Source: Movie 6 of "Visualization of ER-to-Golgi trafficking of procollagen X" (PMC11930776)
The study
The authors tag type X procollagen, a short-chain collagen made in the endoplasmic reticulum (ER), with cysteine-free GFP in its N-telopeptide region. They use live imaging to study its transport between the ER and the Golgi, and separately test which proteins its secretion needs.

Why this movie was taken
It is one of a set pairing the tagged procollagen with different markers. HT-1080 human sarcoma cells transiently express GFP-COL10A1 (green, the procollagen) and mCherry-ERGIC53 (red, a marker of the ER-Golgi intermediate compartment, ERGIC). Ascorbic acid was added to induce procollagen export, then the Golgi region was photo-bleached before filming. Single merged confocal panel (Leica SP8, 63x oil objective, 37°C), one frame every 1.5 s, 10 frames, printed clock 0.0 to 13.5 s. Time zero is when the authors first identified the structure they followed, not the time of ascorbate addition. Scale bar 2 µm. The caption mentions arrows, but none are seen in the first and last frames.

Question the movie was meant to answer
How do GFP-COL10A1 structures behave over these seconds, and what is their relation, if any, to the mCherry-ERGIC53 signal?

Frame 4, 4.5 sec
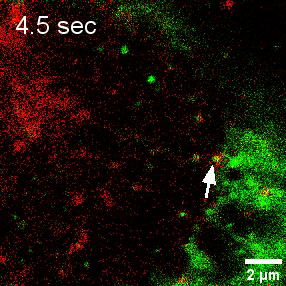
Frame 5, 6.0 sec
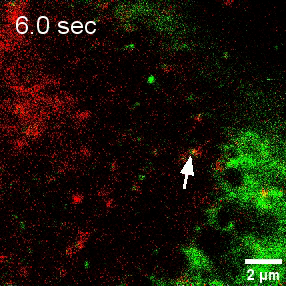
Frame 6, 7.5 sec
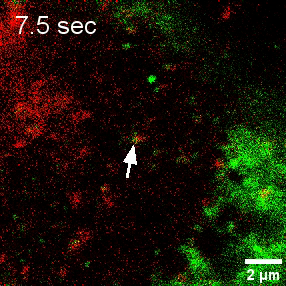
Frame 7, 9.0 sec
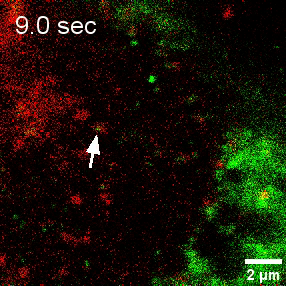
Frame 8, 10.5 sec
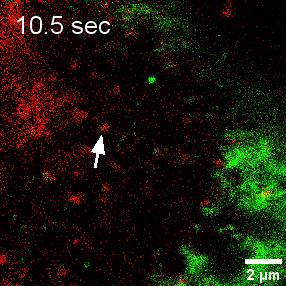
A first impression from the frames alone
A small procollagen X carrier appears to keep ERGIC53 during fast runs and a pause. Seen: mixed GFP-COL10A1 and mCherry-ERGIC53 signal occurs at successive sites from the ER margin outward. Both markers appear together after the jumps at 7.5 and 9.0 s and stay together through the pause at 10.5 s. Known: ERGIC53 cycles between ER and early Golgi, and collagen carriers with and without ERGIC markers have been described. Inference: at least some short-chain collagen leaves in a mobile membrane that contains ERGIC53, rather than ERGIC53 staying at a fixed relay station. Identity is inferred across the long jumps.

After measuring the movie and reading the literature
One collagen X carrier travels with ERGIC53
In one cell, one small moving packet of procollagen X is seen together with the intermediate-compartment marker ERGIC53 at four successive time points on its way toward the Golgi region, which is what the authors already say about this movie.

Procollagen X must travel from the ER to the Golgi, and this movie asks whether it does so in membranes carrying ERGIC53, a receptor that cycles between these compartments. The first reader saw a mixed spot hop toward the ERGIC53-rich area and inferred a moving carrier. For this one carrier in one cell the observation holds and the inference is supported, but it is the authors' own stated result.

First, what is missing. Identity across the long jumps cannot be tested at 1.5-s sampling. Origin is not secured: at 4.5 s the spot touches bright ER, and a second mixed spot is also within reach. At 12.0 s red is no higher than its red-rich surroundings, so ERGIC53 is not shown on the carrier at arrival.

What is seen: the authors' arrows mark frames 2-9. In 4 of 4 clear frames, 6.0-10.5 s, green and red coincide, with red above at least 97% of nearby positions. Runs near 1.4-2.1 um/s are broken by a pause at 9.0-10.5 s, without field drift. A brighter stationary green-only spot has no red in 10 of 10 frames, so the red is not bleed-through. Nine joint spots among 81 green peaks exceed every one of 300 channel shifts; five persist without the carrier. The other 72 green peaks did not pass, so nothing here says most procollagen X structures carry ERGIC53.

Red at the last sites appears with the carrier and is gone afterwards, which argues against fixed ERGIC53 stations. Against a clean reading, weak green was already at the 7.5-s site. Each later step has one joint candidate, and 4.6% of time-shuffles produce a comparable chain; at looser thresholds 45-70% do. Mislinking therefore stays at about 13%.

In companion movies the ERGIC marker RAB1B accompanies the arrowed carrier in 2 of 2 movies, 12 of 14 frames, and the ER marker PDI in 0 of 5 frames. No second ERGIC53 movie exists.

The paper says mCherry-ERGIC53 is incorporated into GFP-COL10A1 vesicles, citing this movie and Suppl. Fig. 5, and its caption calls the arrowed vesicle double-positive. Suppl. Fig. 5 could not be opened. With the same assay the laboratory earlier found ERGIC53 on 6.3% of procollagen IV vesicles and about 70% of a1-antitrypsin vesicles.

Red lies slightly behind green in 5 of 5 frames, but below resolution and probably noise. Budding, motor and mechanism are untested. Overall: real, supported, already reported, low interest.

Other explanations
1. Different mixed spots linked by eye: about 13%. For: looser-threshold time-shuffles often make chains; green already present at the f6 site; two possible predecessors at f4. Against: a single joint candidate per later step; strict shuffle 4.6%.
2. Procollagen passing stationary ERGIC53 stations: about 3%. Against: red peaks at f6-f8 sites appear only with the carrier.
3. Chance overlap of red: about 2%. f7 alone could be chance (0.029); the joint count exceeds 300 of 300 channel shifts.
4. Bleed-through or video colour compression: about 1%. Against: green-only controls.
5. Two membranes tethered and moving together: not separable at this resolution (centroids 0.06-0.24 um apart); included in the best explanation.
6. Retrograde ERGIC53 carrier: about 1%; motion is toward the red-rich region.

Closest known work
PMC11930776 (opened): the source; same vesicle, same conclusion. Left over here: only the speed, the pause and the control tests, which are measurements and not a new biological finding.
PMC10511052 (opened at ERGIC53 passages): procollagen IV in HT-1080, mCherry-ERGIC53 on 6.3% of procollagen IV vesicles and about 70% of GFP-a1AT vesicles. Same assay; opposite result for type IV, same for conventional cargo.
PMC7390636 (opened in part): cargo leaves stable ER exit sites in Rab1-dependent carriers; different cargo and marker.
PMC4709264 (search listing only): TANGO1 recruits ERGIC membranes to procollagen VII patches on the ER; not moving carriers.
Hirata 2022, procollagen III with ERGIC53 and RAB1B: not found in the search; known only through the source's citation.

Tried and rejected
First green-only control used wrong coordinates, redone. First f9 red position was a neighbouring peak. First shift control counted one object twice at f6, redone with merging. First chain test used a 61-px limit that missed the real f5-f6 step, so its zero is void; redone at 66 px. Intensity as identity tag rejected: arrows clip the aperture, 6 px at f6. Channel misregistration: best correlation at zero shift. Drift rejected.

